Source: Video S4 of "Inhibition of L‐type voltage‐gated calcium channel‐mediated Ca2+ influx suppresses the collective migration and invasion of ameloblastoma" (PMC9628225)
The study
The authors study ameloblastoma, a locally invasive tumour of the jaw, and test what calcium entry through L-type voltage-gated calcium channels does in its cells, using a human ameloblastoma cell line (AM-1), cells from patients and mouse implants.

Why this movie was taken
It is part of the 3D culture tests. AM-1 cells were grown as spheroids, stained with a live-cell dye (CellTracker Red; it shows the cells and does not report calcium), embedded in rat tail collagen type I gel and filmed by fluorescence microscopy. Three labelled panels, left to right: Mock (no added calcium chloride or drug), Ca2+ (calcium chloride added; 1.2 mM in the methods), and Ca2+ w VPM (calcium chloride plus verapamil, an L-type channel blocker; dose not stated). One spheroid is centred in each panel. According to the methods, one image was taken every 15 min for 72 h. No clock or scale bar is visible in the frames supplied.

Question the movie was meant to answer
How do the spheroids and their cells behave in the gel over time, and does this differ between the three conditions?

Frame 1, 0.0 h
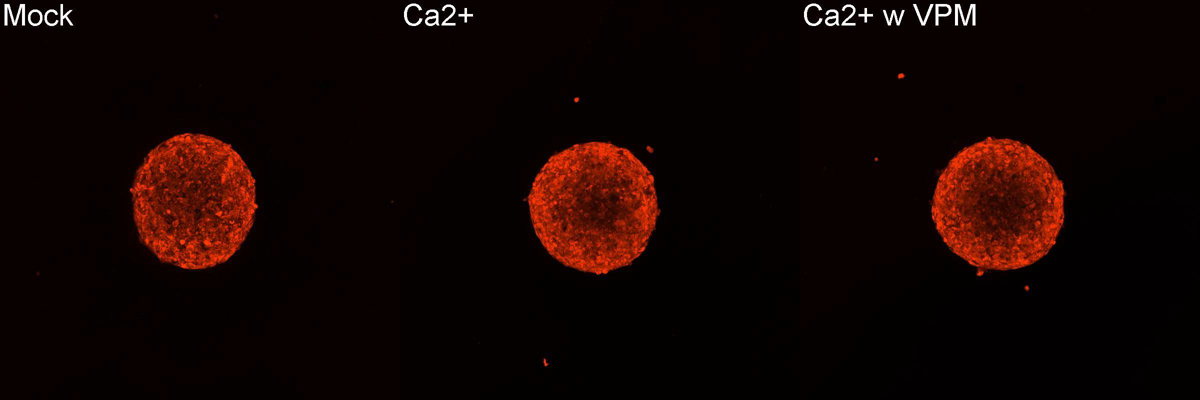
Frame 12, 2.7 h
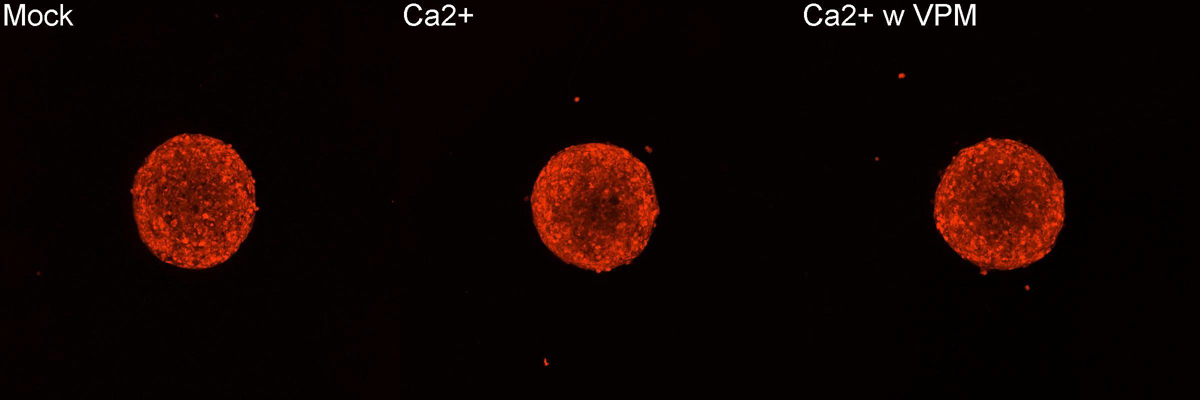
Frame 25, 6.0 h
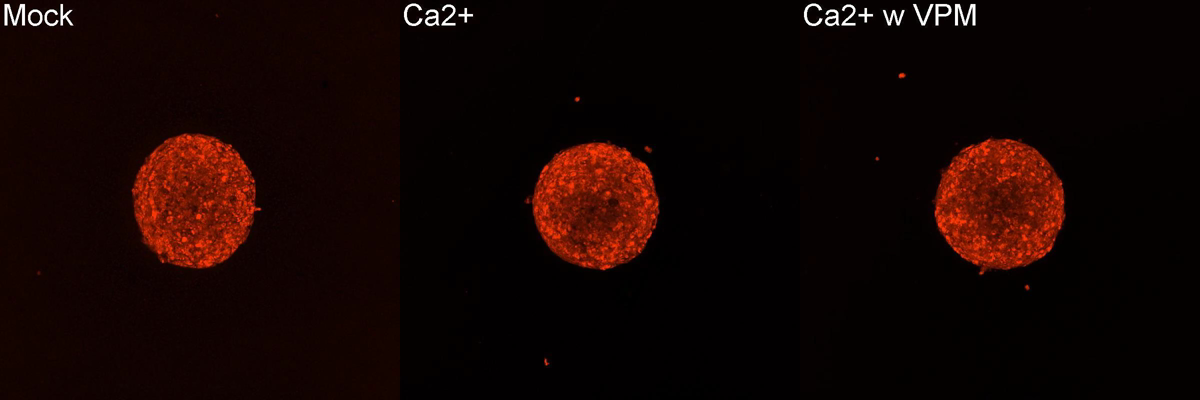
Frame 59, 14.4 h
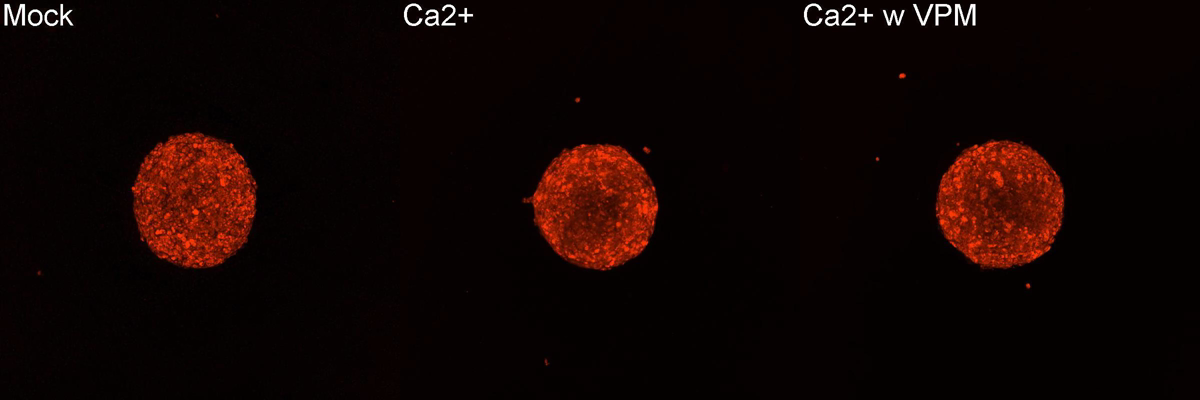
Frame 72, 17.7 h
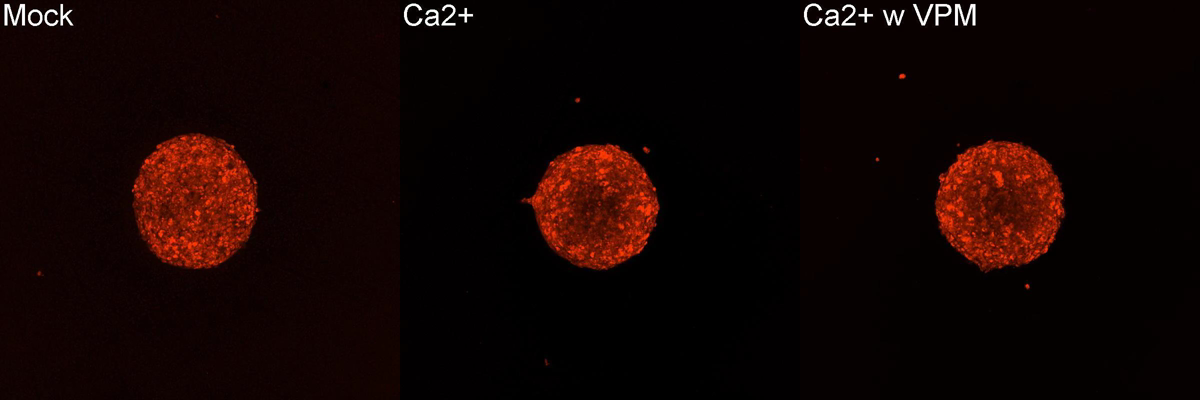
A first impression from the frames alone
Added calcium tightens spheroids even with verapamil, so compaction and invasion come apart. Frames and earlier measurements: both spheroids with added calcium draw in steadily to about 93% and 94-95% of starting width by 26.9 h, while Mock stays at 98-99%. Only the calcium spheroid without verapamil later invades. Established: extracellular calcium stabilises cadherins, and cadherin-actin tension compacts spheroids. Inference: calcium may act from outside to tighten cells and through L-type channels to let them leave, two opposing effects that verapamil separates.

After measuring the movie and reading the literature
Calcium spheroids shrink slightly, verapamil only partly prevents it
In one filmed tumour-cell ball per condition, the outline shrinks about 6-7% in a day with added calcium, about 3-4% with calcium plus the channel blocker verapamil, and about 1% or less without added calcium, and only the first goes on to invade; no replicate was available and the cause is untested.

The movie holds one spheroid per condition, and the tests that would settle the claim (replicates, volume, verapamil alone, cadherin blocking) are absent from the paper. The nearest test, Video S5, goes against generality: 0 of 2 primary spheroids in calcium shrink.

Within this movie the outline change is real. By 26 h the edge radius is about 0.93-0.945 of its start with calcium, 0.96-0.97 with calcium plus verapamil and 0.99-1.00 in Mock, by three edge levels and by a threshold-free edge. It is all-sided. Debris pairs in the gel close by only 0.4-0.5%, so magnification and general gel shrinkage do not explain it.

The two calcium spheroids do not behave alike. Verapamil delays shrinkage: at 6 h that spheroid is unchanged (0.999) while calcium is at 0.982; afterwards they shrink at similar rates to about 22 h, and verapamil retains about half of the total. I had read an early calcium-specific phase here, but the threshold-free edge does not separate calcium from Mock before 10 h (1.6 standard errors), because Mock also shrinks a little early; that idea is dropped. The verapamil spheroid then forms no strands, only a few surrounding specks that appear mostly after shrinkage has ended.

The likely biology is ordinary: external calcium stabilises cadherins, and adhesion with cortical tension rounds up a cell mass (established). The paper's stills agree in part: the verapamil spheroid has a smoother actin-lined rim than Mock, and a verapamil-treated primary spheroid stains for E-cadherin. Its 2D data disagree: under verapamil the cells do not cluster and junctions look like Mock. Texture inside the calcium spheroid does not move inward with its rim, as uniform compression would need, although that tracking drifts in Mock too. Mock itself may be loosening after transfer from DMEM (inference).

So what is seen is that a spheroid can shrink part-way under verapamil without invading, in 1 of 1. That calcium acts from outside to tighten and through L-type channels to release cells is untested, and a partial, delayed effect at an unstated dose does not show independence from the channel.

The source paper does not describe or plot the early shrinkage; Fig. 4 compares 0 and 72 h. Modest shrinkage of untreated spheroids in collagen before migration, tied to cadherin and surface tension, is published for glioblastoma (PMC11069407), and tumour spheroids are known to need calcium and E-cadherin to hold together (PMC2808321). This is a small new instance of a known behaviour, worth replicates but not more.

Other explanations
Exclusive shares with the 55% above.
1. Spheroid-to-spheroid variation, settling or placement in gel, unrelated to calcium (about 25%). For: n=1 each, differences of 2-3.5 px. Against: smooth, all-sided, 7-9 within-spheroid SE at 26 h for Ca and VPM against Mock, which does not measure between-spheroid spread.
2. Focus or imaged-plane change (about 8%). For: Mock edge blurs, interior in Ca does not converge. Against: threshold levels and steepest edge agree.
3. Verapamil toxicity or shedding as the separate cause in VPM (about 7%). For: specks around VPM rise to 18 by the end. Against: 1-3 specks through 27 h, when shrinkage is over; total signal falls no more than in Mock.
4. Osmotic or chloride effect (about 3%): 1.2 mM CaCl2 is a few mOsm and should act in minutes (established reasoning); untested.
5. Gel shrinkage or zoom (about 2%): debris closes by only 0.4-0.5%.
Within the best explanation, loosening of Mock in low calcium is a live variant: spheroids are made in DMEM with serum and moved to medium with or without calcium, untreated glioblastoma spheroids shrink modestly in collagen anyway, and Mock regrows to 1.00-1.015 by 68-71 h.

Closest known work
Nearest: PMC11069407 (opened): glioblastoma spheroids in collagen I; DMSO controls lose cross-sectional area modestly and the gel is drawn in before cells migrate; lower N-cadherin and surface tension go with swelling. Same: early pre-invasion shrinkage in collagen tied to cadherin and surface tension. Differs: hours not a day, no added calcium, no L-type blocker.
PMC2808321 (opened): calcium depletion or E-cadherin antibody dissolves MARY-X tumour spheroids. Differs: no blocker, no gel.
PMC6361217 (opened): E-cadherin, actin and microtubules drive aggregation and compaction of forming spheroids. Differs: formation, no calcium or channel test in passages read.
PMC5715246 (opened): AM-1 invasion with fibroblasts; no match for contraction, calcium, shrinkage or compaction terms.
PMC9628225: the source; end point only.
Left as new: partial, delayed shrinkage of an AM-1 spheroid under calcium plus verapamil without invasion, in 1 of 1. Searches in checks found no paper reporting it.

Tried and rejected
An early calcium-specific phase abolished by verapamil: suggested by thresholded radii but Ca against Mock is only 1.6 SE at 3, 6 and 10 h with the steepest-edge measure; dropped. Plain threshold area in Ca: confounded by the dim core. Interior strain as a compaction test: detects a synthetic shrink but Mock drifts, used only as a caution. First S5 measurement used a wrong crop, redone in a check. Gel shrinkage and zoom: rejected by debris spots. Shedding as cause in VPM: wrong timing.

